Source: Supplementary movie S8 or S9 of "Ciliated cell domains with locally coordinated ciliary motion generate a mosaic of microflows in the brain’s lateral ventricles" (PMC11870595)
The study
The authors dissect and flatten the lateral ventricle wall of wild-type mice and of mice lacking neuronal nitric oxide synthase (nNOS KO), then examine cell polarity in fixed tissue and cilia motion, beat frequency and fluid flow in living explants.

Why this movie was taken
It is one of a pair showing cilia motion at high magnification, S8 in wild type and S9 in nNOS KO. The caption covers both and the frames carry no label, so the genotype here is uncertain. There is a single panel. Red is a far-red live dye used to show cilia; green is the channel for fluorescent beads (1 or 2 µm; the paper gives both) added to follow flow. The round yellow-green object is probably a bead, but it is not labelled. Movies were generally recorded at 20x or 40x, 65-120 frames per second, for 3-4 s; the exact rate for this file is not given. 200 frames; no clock or scale bar.

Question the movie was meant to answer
How do the cilia move in this tissue, and how does their motion compare within and between cells?

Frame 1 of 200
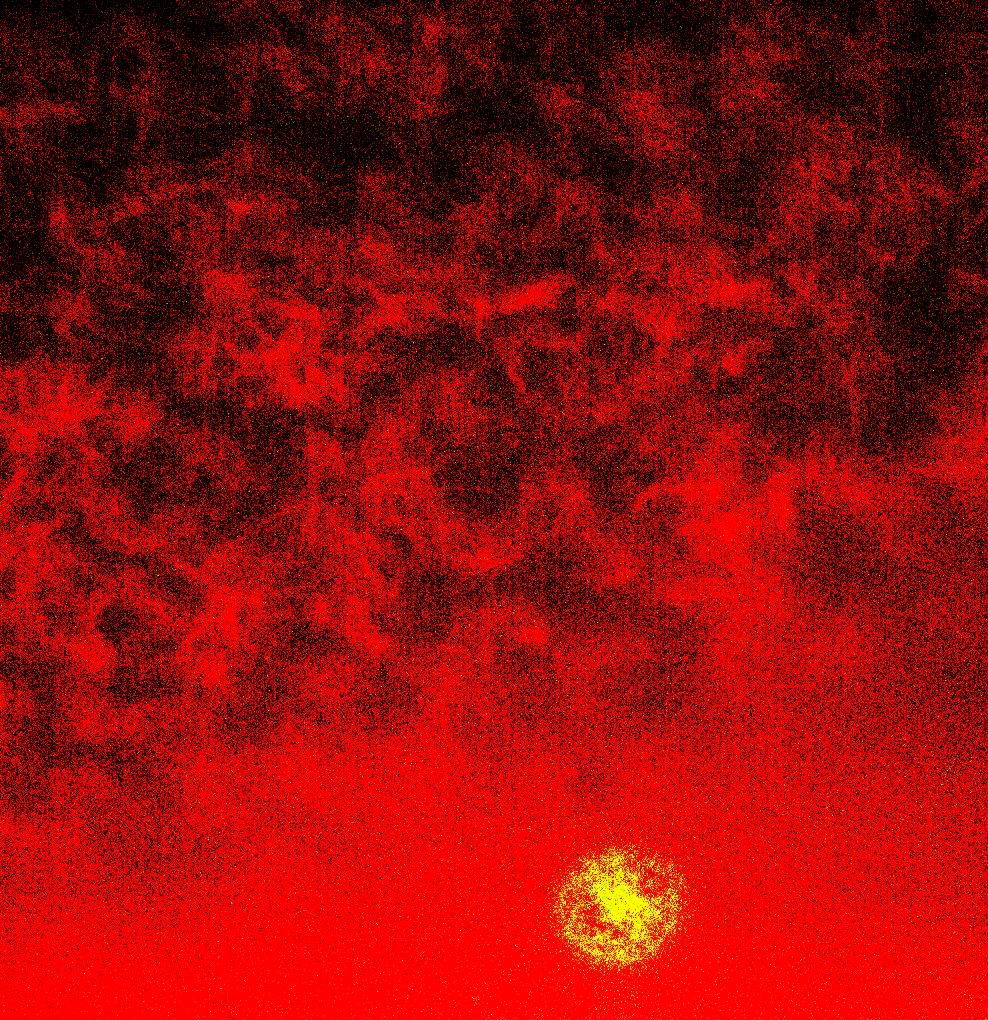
The lateral ventricle wall is lined by ependymal cells, each carrying a tuft of dozens of motile cilia that push cerebrospinal fluid along its surface. From other work, dynein motors slide the microtubule doublets inside each cilium, and basal bodies anchored in the apical cortex set its stroke direction. Net flow requires cilia to share a direction within a cell (rotational polarity) and tufts to agree between neighbours (tissue polarity). The experiment asks whether losing nNOS disturbs that order or the beating itself. Nitric oxide tunes beat frequency in airway cilia, partly through cGMP, so either is plausible, but this explant's genotype is unknown.

Here the cilia dye picks out patchy tufts with a few thin, curved strands, probably single cilia or small bundles lying partly in the focal plane. The dimmer gaps may be apical surface between tufts, or cilia out of focus, since cell borders are not marked. Along one side of the field the signal merges into a saturated haze, so individual cilia cannot be judged there. The round object in that haze is probably a flow-tracking bead, blurred by defocus. One frame cannot show whether the cilia are beating; strands pointing several ways could be different stroke phases or different beat axes.

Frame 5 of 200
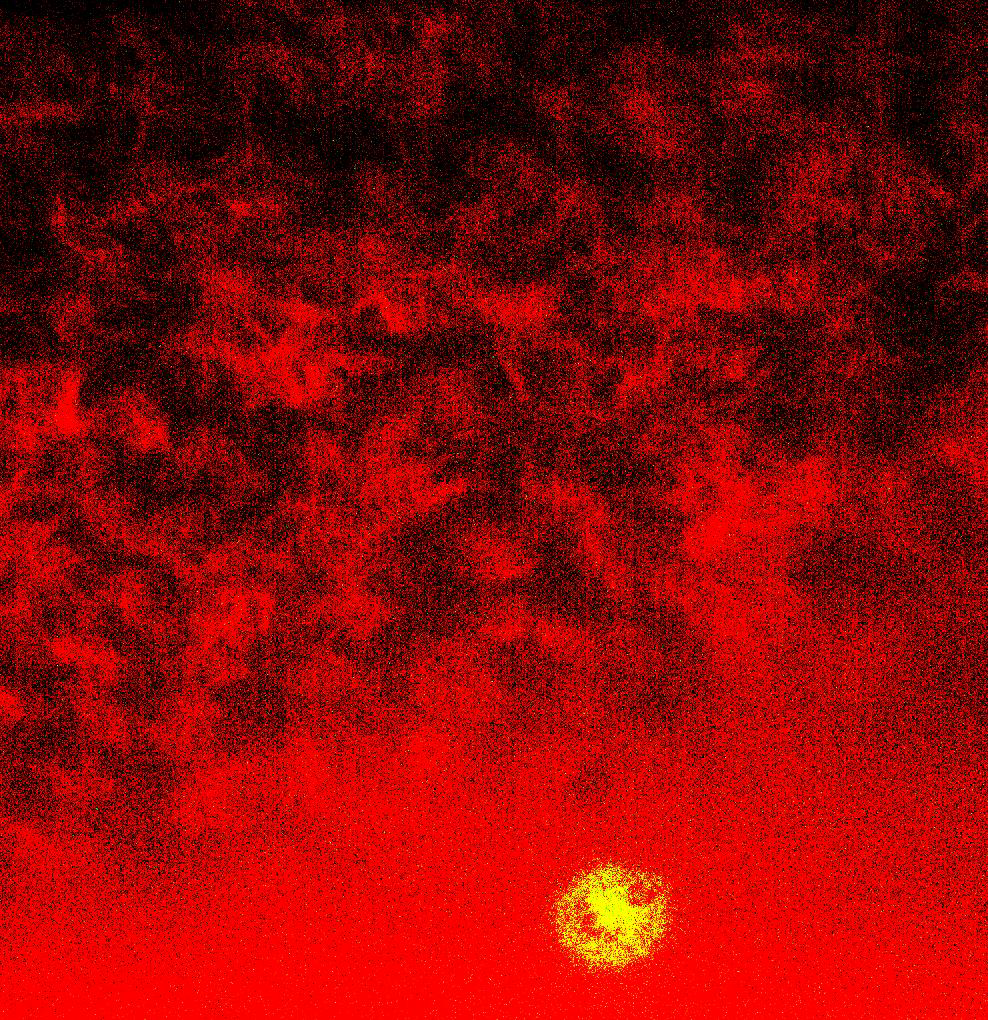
Many of the cilia are beating, but not all: over these four frame intervals (about 35-60 ms at the stated rates), tufts in the middle of the field change shape, while the sharp, dye-stained filaments in the third of the field farthest from the haze keep the same pattern. A thin strand between the moving tufts also stays almost in place, so this is not the whole explant drifting. In mid-field, the tuft beside a dim pocket pushes a tapered bundle of cilia into it step by step, as the curved bundle along the pocket's edge shortens into a compact clump and a neighbouring band lengthens. Such smooth progress suggests part of one stroke, with dynein-driven bending swinging grouped cilia through or out of the focal plane. Power and recovery strokes cannot yet be told apart, and the differing movements may reflect beat phase rather than misaligned axes.

The steady filaments may be poorly motile cilia, ciliary bases, or other stained material. The probable bead shifts slightly and its blurred outline shrinks, so it is probably moving closer to focus, jostled by fluid or cilia; this is too little to establish net flow.

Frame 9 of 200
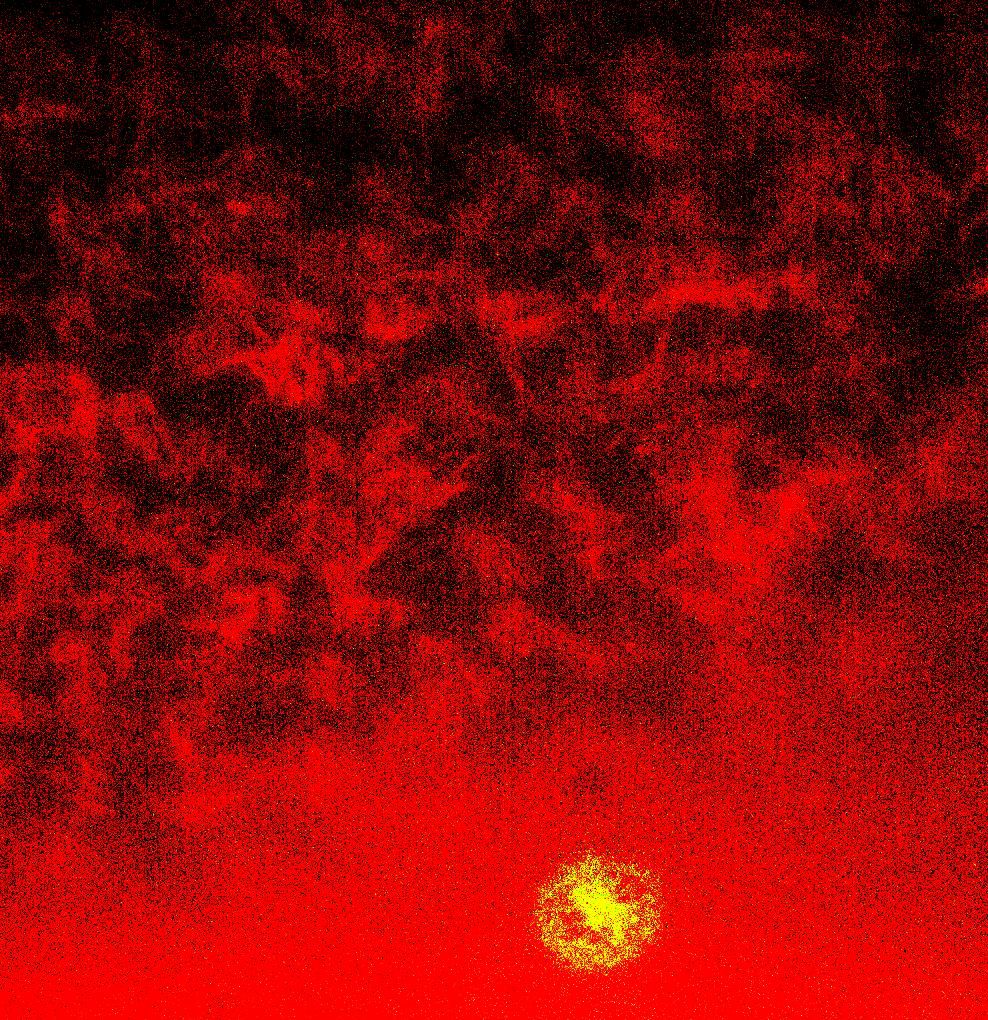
The tufts keep beating, and neighbouring bundles are changing in different ways over the same 35-60 ms. Beside the dim pocket, the tapered bundle stops advancing; its cilia instead line up along a straight, oblique margin, as the compact clump inside the pocket fades, probably by swinging out of focus. Farther along, a large tuft opens a notch between two arms, and another tuft gathers into a sharp, extended band. Cilia within a bundle therefore seem to move together, probably through fluid coupling between close neighbours, while tufts sit at different phases. That does not show different beat axes, which would need each tuft followed through a whole stroke.

The thin strand still holds its place, so the cilia move against a stable tissue. The probable bead drifts steadily one way, which may be slow local flow, but one bead cannot define tissue-wide transport. Its outline widens again, so the earlier approach to focus was not sustained.

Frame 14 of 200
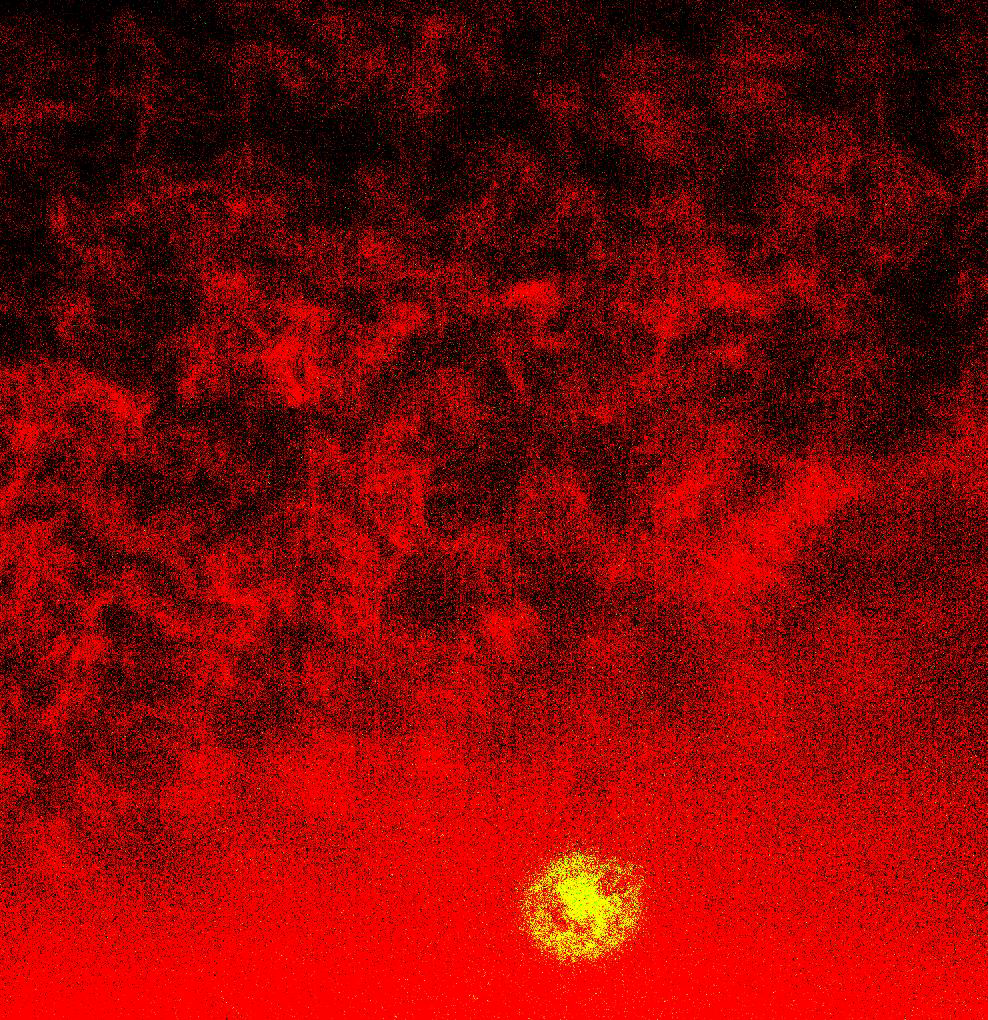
The tuft beside the dim pocket has reversed: its cilia hold their straight, oblique margin for about one more frame, then pull back out of the pocket over the next two or three. The pocket widens and the bundle ends with a steeper edge. Advance, pause and retreat make this the first clear stroke reversal, as expected when dyneins on opposite sides of the axoneme take turns driving the bend. The retreat is no quicker than the advance: the bundle changed more per frame while reaching in during frames 2-4 than it does now, although the cilia signal was also fading then. Bundles leaving the focal plane could distort either speed, so power and recovery strokes remain unassigned.

Neighbours are again at other stages. The notched tuft stretches one arm into an oblique band, while the sharp band farther along breaks into shorter patches. Staggered timing still explains this without misaligned axes.

The thin strand stays put. The probable bead continues drifting the same way, making sustained local flow more plausible than random jostling.

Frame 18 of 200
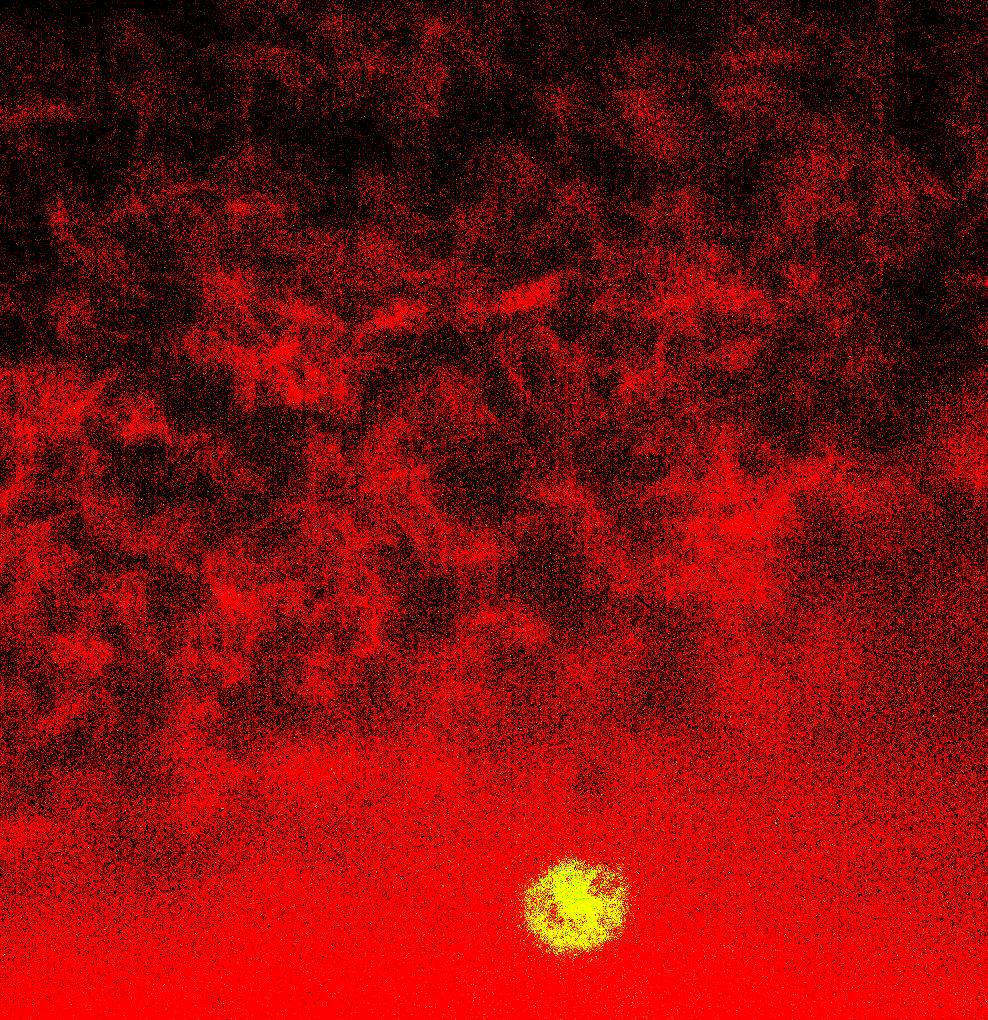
The ependymal tufts are passing through different stroke stages, and a second tuft now pulls back. The large notched tuft steadily withdraws the oblique arm it had stretched out; its cilia gather into a broader mass with a steep edge as the notch fills. It shortens toward the same side as the mid-field bundle's earlier retreat, so the two cells may share a similar axis with a time lag, though neither has been followed through a full cycle.

The cilia beside the dim pocket no longer hold a steep edge. They extend along its lower margin as a curved arm, most clearly over the last two intervals, probably beginning another sweep, while a compact clump below opens into an arch. Near the steady strand, a band lengthens within one interval and then holds, and a second thin strand appears, probably swinging into focus.

The probable bead's outline shrinks mainly from one side with little net shift, suggesting movement toward focus and adding little support for sustained flow.

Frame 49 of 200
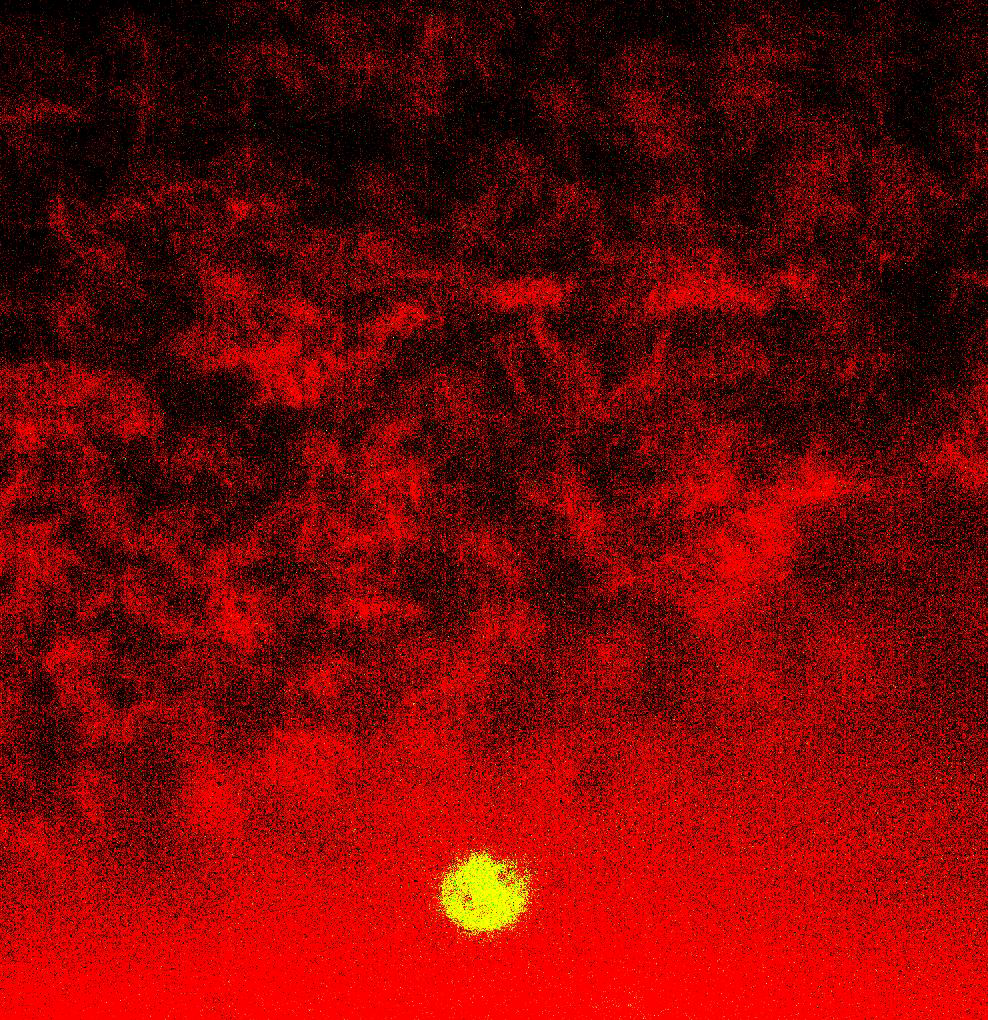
The ependymal cilia keep a repeating beat, but each tuft keeps its own tempo. Beside the dim pocket the shapes recur about every 17-18 frames, roughly 4-7 Hz at the stated frame rates, whereas one tuft beyond the steady strand repeats in about 13-14 frames and another takes about 19. In a zebrafish multiciliated epithelium, cilia of one cell also beat at a similar frequency while the tissue divides into frequency patches (PMC9940908). The filaments far from the haze still do not beat.

The mid-field bundle sweeps into the pocket in about four frames, holds for about six, then withdraws over two or three. The sweep in changes the bundle fastest; the withdrawal is weaker and may partly be loss of focus, so the power stroke remains unassigned.

The large tuft opens its notch and stretches its oblique arm, which is still out as the mid-field bundle withdraws. The same order appeared earlier; these two have nearby periods, but neither coupling nor a shared axis is shown.

The probable bead has travelled clearly farther the same way, advancing mainly mid-cycle and nearly stalling between. Its stall at frame 18 therefore looks like a pause in pulsed, beat-driven flow, not evidence against it.

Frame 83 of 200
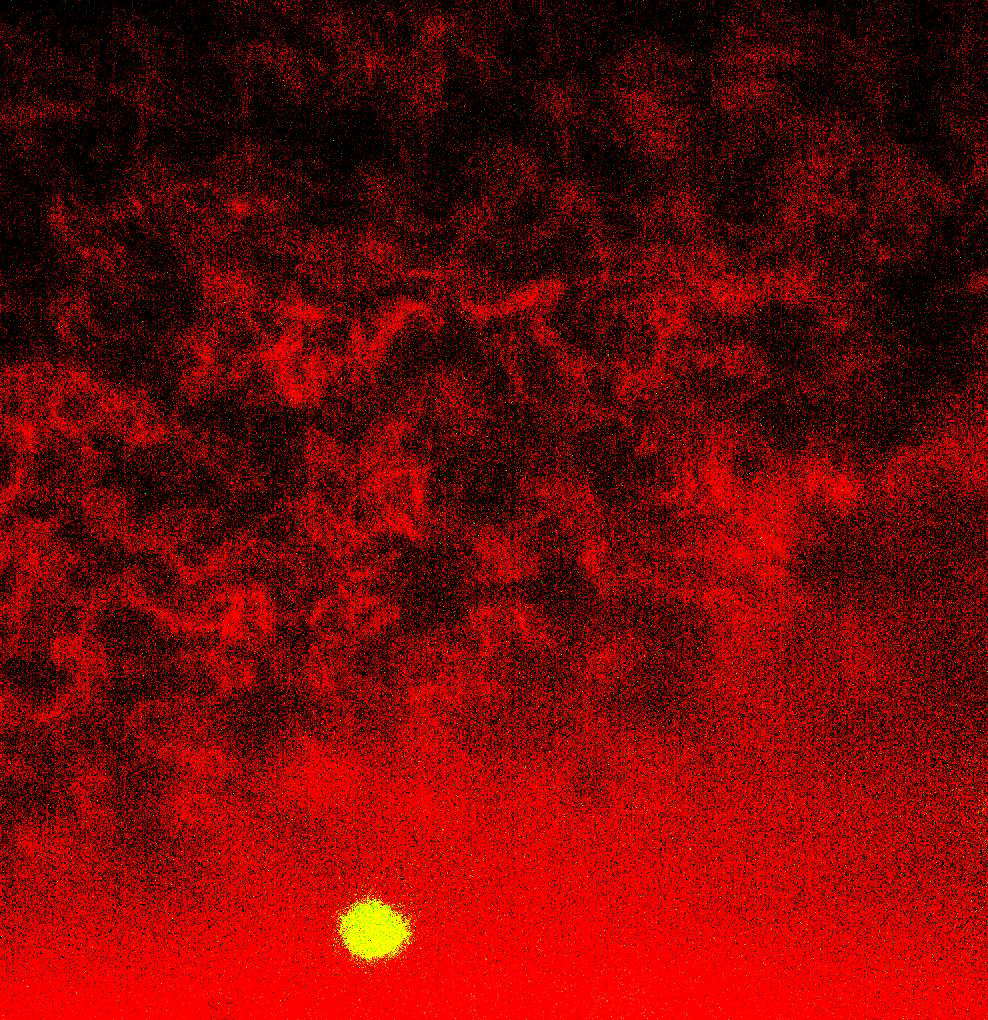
The ependymal tufts keep beating for about two more cycles, with no sign of slowing. Beside the dim pocket, the tapered bundle again reaches in, curls and pulls back to a steep edge. The large tuft gathers, opens its notch, extends its oblique arm and then loses that shape. The bundle's beats are uneven: about 20 frames separate its full extensions across the start of this interval and about 17 the next two. Tufts with shorter and longer periods keep slipping past it in phase, so order between neighbours is local and not fixed across the tissue. The persistent thin strand still barely moves.

The probable bead covers slightly more ground per cycle than before, supporting steady, beat-driven transport, though its path now bends away from the mid-field tufts. It surges as the mid-field bundle sweeps in the opposite way and slows during the retreat. The bundle's fastest movement thus coincides with the push but points against the drift, so it may not be what moves the bead; nearer cilia hidden in the haze could. Its smaller outline suggests movement toward focus.

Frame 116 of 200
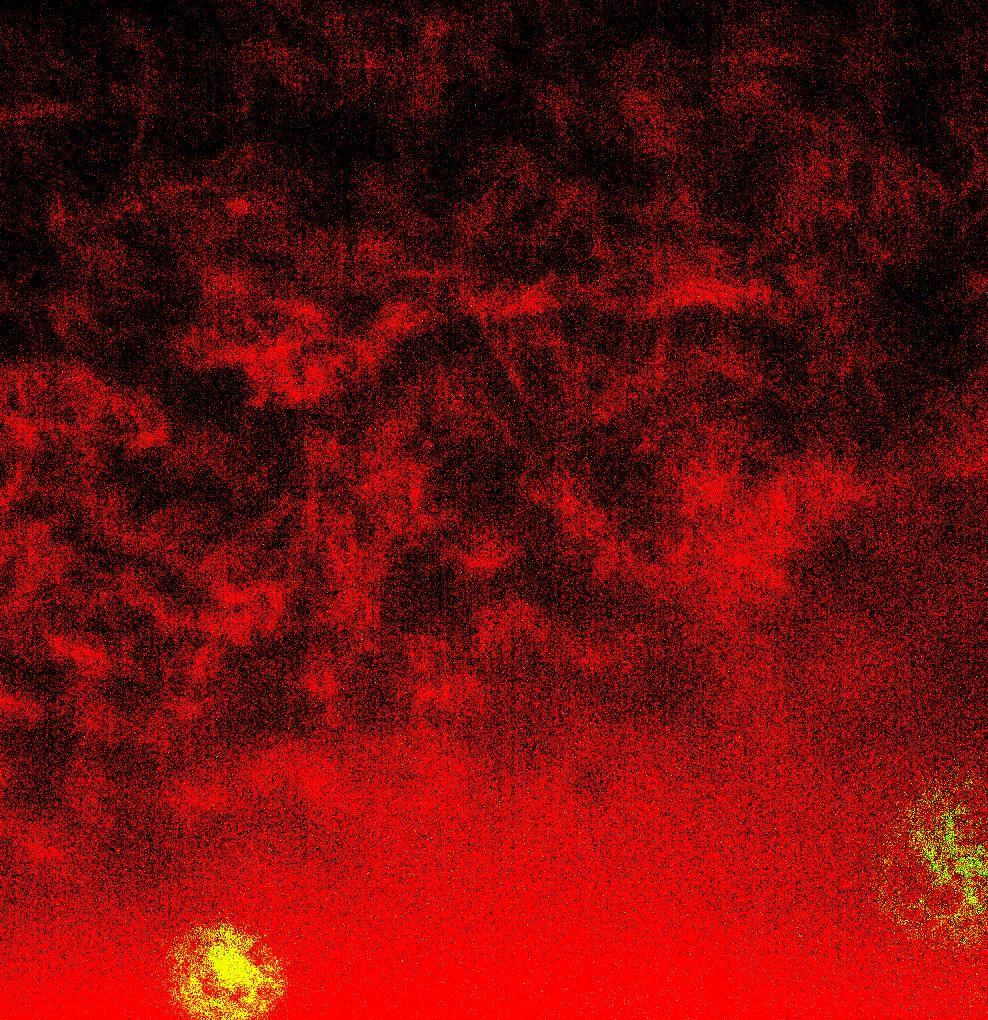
The ependymal cells sustain a pulsed flow for about two more cycles, and a second particle now supports it. This defocused object, probably another bead, enters the field far from the first and drifts the same way; its blurred image has the same inner pattern as the first, as expected if the optics set that pattern. After the second bead's slow entry, both surge together around frames 105-111 and slow again, so the pulse reaches across the field and is not an eddy around one bead. The first bead now covers about half again as much ground per cycle as before. Its path later straightens and its image spreads into a ring with a bright core, so it has probably left the focal plane, and some of the speed-up may reflect a different height above the cilia.

The mid-field bundle again sweeps in against the flow during the surge and retreats as the first bead slows. Its shape returns after about 16-17 frames, but tufts elsewhere take about 13 to 19, so the pulse need not come from one synchronised carpet. The genotype stays open.

